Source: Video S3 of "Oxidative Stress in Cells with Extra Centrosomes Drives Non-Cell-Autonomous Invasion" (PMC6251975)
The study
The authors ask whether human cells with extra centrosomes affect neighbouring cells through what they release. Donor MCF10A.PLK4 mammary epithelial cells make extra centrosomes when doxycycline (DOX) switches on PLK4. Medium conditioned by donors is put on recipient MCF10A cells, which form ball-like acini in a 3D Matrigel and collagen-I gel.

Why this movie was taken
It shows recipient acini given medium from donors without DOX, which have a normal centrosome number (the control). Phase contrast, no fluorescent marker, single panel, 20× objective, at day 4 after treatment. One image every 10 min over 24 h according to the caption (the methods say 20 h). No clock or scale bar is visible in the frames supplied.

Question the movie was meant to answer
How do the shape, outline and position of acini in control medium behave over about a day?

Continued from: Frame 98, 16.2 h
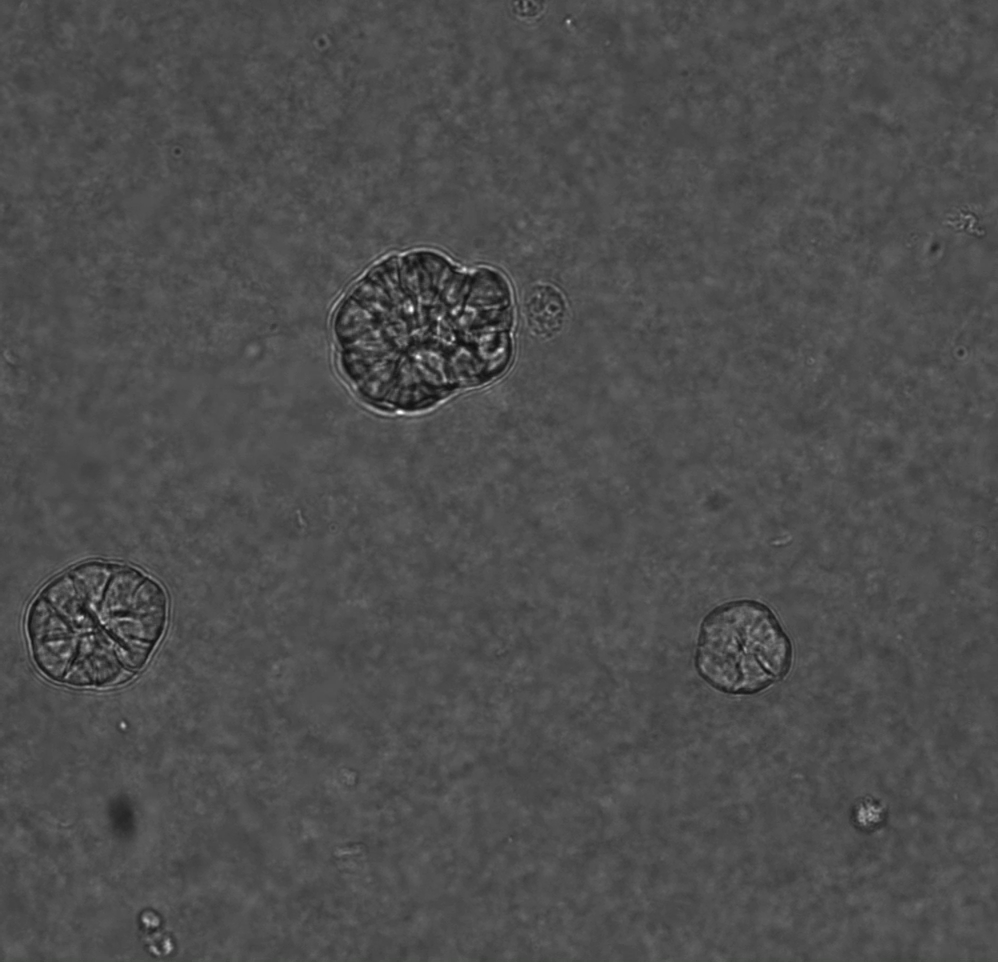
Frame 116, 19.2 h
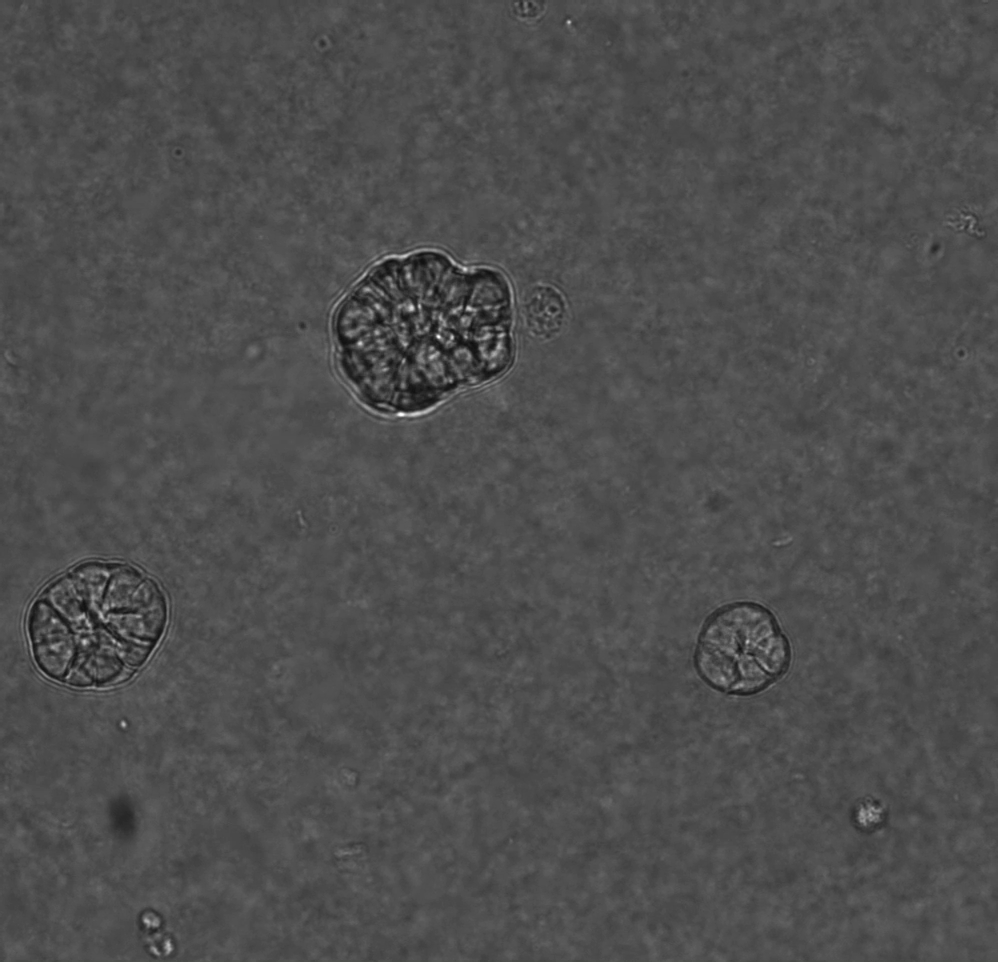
The third acinus is now remodelling slowly. Its main borders hold their positions, while an oblique border on the side away from the other acini grows longer and darker, mainly from about 17.8 h. The border between the two wedges beneath it dims but can still be followed, so those cells have not merged or been replaced; the contact has probably tilted or slipped partly out of focus. The long border that stood out at 16.2 h shortens and fades but remains. Strengthened borders of this kind may be lengthening junctions under tension. No division is resolved and no lumen opens.

The smallest acinus loses its lower dent while a shallow notch appears higher on the same side, and its converging borders become clearer. Surface indentations there are therefore reversible, consistent with local cortical tension. In the largest acinus, a second indentation deepens below the smaller lobe, roughly doubling in depth, and the upper margin becomes more scalloped. Outer cells on either side of this dent probably bulge as their shared border is pulled inward.

All three remain in place with closed edges and little size change, so this remodelling still produces no invasion.

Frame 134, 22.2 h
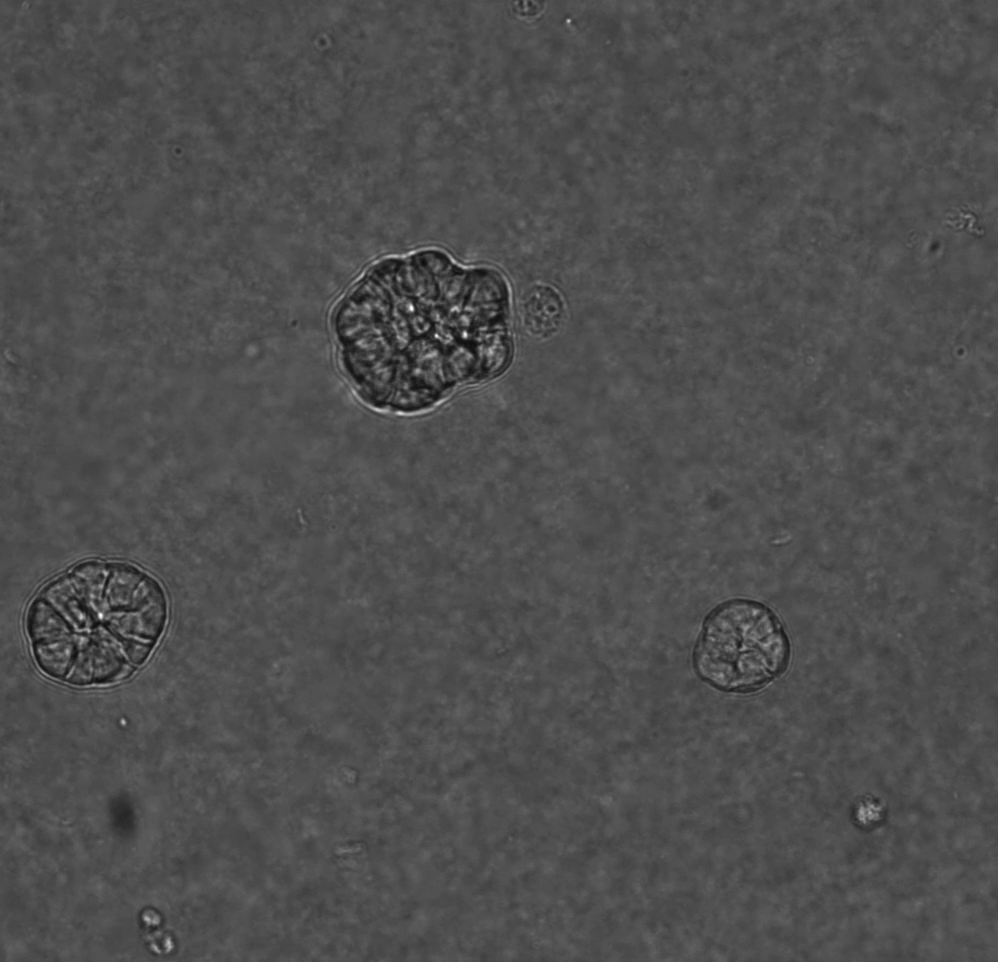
The third acinus keeps its cell arrangement. The border between the two wedges on the side away from the other acini, dim at about 18 h, is sharp again by about 21 to 22 h. Because the same border was visible earlier, its return is not a new junction and gives no evidence of division; the contact probably tilted back or returned to focus. Toward the largest acinus, a border running out from the centre becomes longer and more curved under a broad cell. Bright granules remain at the centre and do not reveal a lumen. Cells here are holding most of their neighbours for hours while single contacts bend.

In the smallest acinus, the notch on its margin fills out and the converging borders become shorter and less distinct, another reversal consistent with shifting cortical tension. The largest acinus keeps its upper notch, and the indentation below its smaller lobe continues to deepen, so that the lower part of this lobe stands out as a rounded bulge. Its outer cells probably contract along their shared borders and bulge between them.

All three stay in place, sealed and nearly constant in size over this interval, with no protrusions into the gel.

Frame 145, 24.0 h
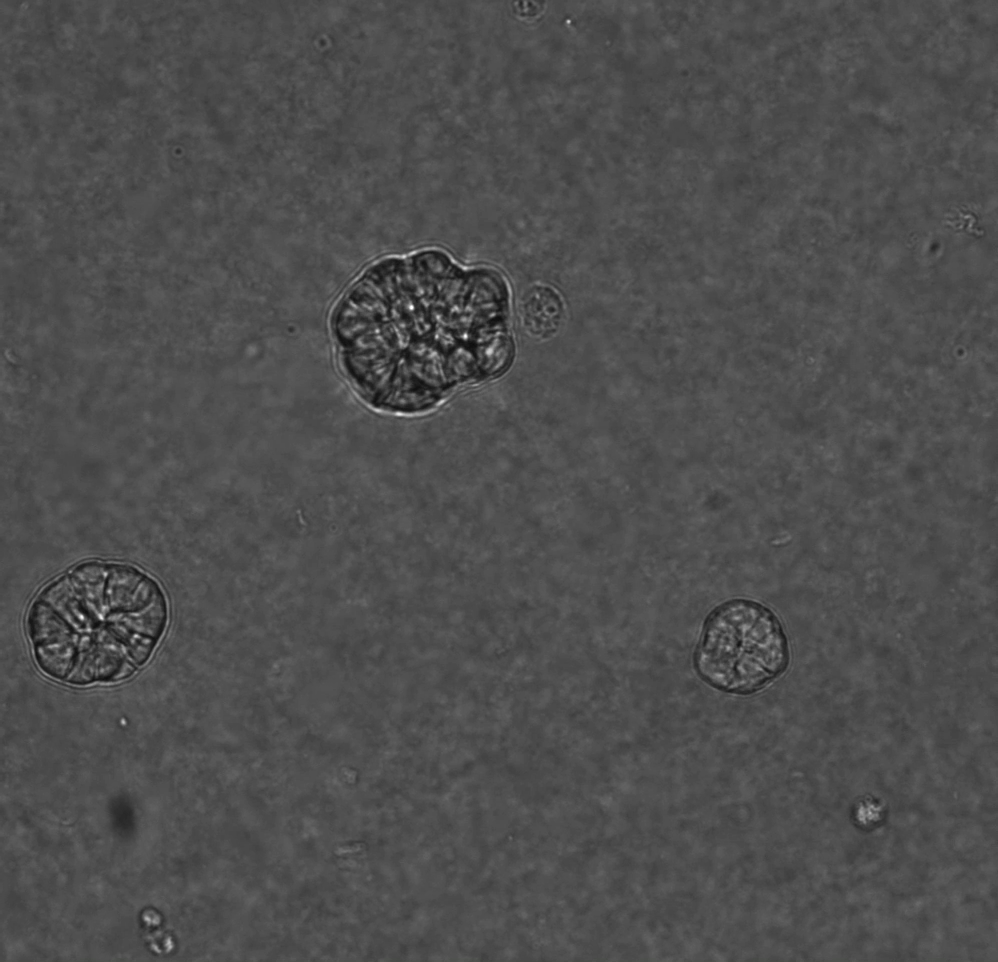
The control acini end the day still remodelling slowly inside closed boundaries. In the third acinus, the curved border facing the largest acinus now arches beneath a broad, rounded cell, and from about 23.2 h a compact, dark-edged profile appears just beside the centre, interrupting a long border that had run toward the margin. A cell may be pushing between its neighbours there, or an inner cell may have moved into view; no division is resolved. The two wedges on the opposite side remain, and the bright granules at the centre persist without a cavity opening.

In the largest acinus, borders near the lower margin gather into a clearer fan while the central outlines blur, probably through continued repacking. Both indentations beside its smaller lobe persist, so its lobes remain distinct. The smallest acinus becomes slightly more angular as its inner borders fade, perhaps partly through focus.

Across 24 h, all three change packing and surface contour, and at least two show probable cell divisions, yet none sends protrusions into the gel, disperses, migrates or grows. The largest instead becomes roughly an eighth smaller in cross-section. In this control medium, internal motility and division are therefore not accompanied by visible invasion, though three acini are a small sample.

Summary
MCF10A acini are cohesive epithelial clusters. Known biology suggests that E-cadherin junctions hold the cells together, actomyosin tension shapes them and integrins attach the outer cells to basement membrane; none of these is labelled here. At 0 h, three compact acini have closed outlines. Their inner borders then rearrange, fastest early on and more slowly after about 10 to 12 h, with no coherent spinning in the image plane. Cells probably slide, change shape and divide. In the smallest acinus one cell rounds at about 7.5 h and is replaced by two profiles at 8.0 h; in the third, a cell rounds at 10.5 h and is replaced by two from 11.2 to 11.5 h. Both fit mitosis, though chromosomes are unlabelled. The largest acinus loses its internal cleft by 1.3 h, deepens an upper notch between 5 and 9 h and a second one below its smaller lobe between 17 and 22 h, and loses roughly an eighth of its cross-section, mostly before 14 h. The smallest rounds up by 5.3 h, then gains and loses shallow dents between about 16 and 22 h. The third's small central compartment, seen at 10.8 h, closes into a seam by about 14.5 h. No acinus opens a lasting lumen, grows or invades the gel.

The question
In control medium, all three acini stay compact, sealed and in place for 24 h. The 0 h and 24.0 h frames show this best: no cells leave and no protrusions enter the gel. The small displacement is largely shared with debris, so it is not migration. Outline is not fixed, however: the largest acinus goes from nearly smooth to scalloped (0, 10.8 and 24.0 h), while the two smaller ones stay nearly round with shallow changes. Protrusions would have been seen: in another movie of the same paper, taken at the same frame size and number and probably the +DOX companion, acini send long, branched protrusions into the gel. The movie answers the question clearly for these three acini but only partly for control acini in general, because the sample is small.

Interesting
1. *Lasting lobulation with shrinkage.* The largest acinus becomes scalloped and smaller in cross-section, whereas dents in the smallest reverse and the other two keep their size to within a few per cent. It may be compacting as outer cells bulge under lateral tension, or tilting so that a smaller section is seen. The shape change is clear, but the cause is not. Imaging labelled myosin and laminin in 3D, with mild myosin inhibition, would test this.

2. *Division without invasion.* Two cells round for about half an hour and are each replaced by two profiles that stay inside the acinus. Confidence is fairly high for the smallest acinus, moderate for the third, and low for a weaker event in the third at about 8.5 h. Labelled nuclei would decide, and would show whether the division plane keeps daughters in the outer layer.

3. *Slowing internal motion.* The pattern of borders changes almost completely over 6 h early on but is largely kept over 6 h late in the movie, in all three acini. Cells may be settling as junctions and basement membrane mature; focus settling explains only about the first hour. The slowing is clear, but the cause is a guess. Tracking nuclei beside labelled laminin would test it, and would also show whether the third acinus's closing compartment was a failed lumen or an inner cell.

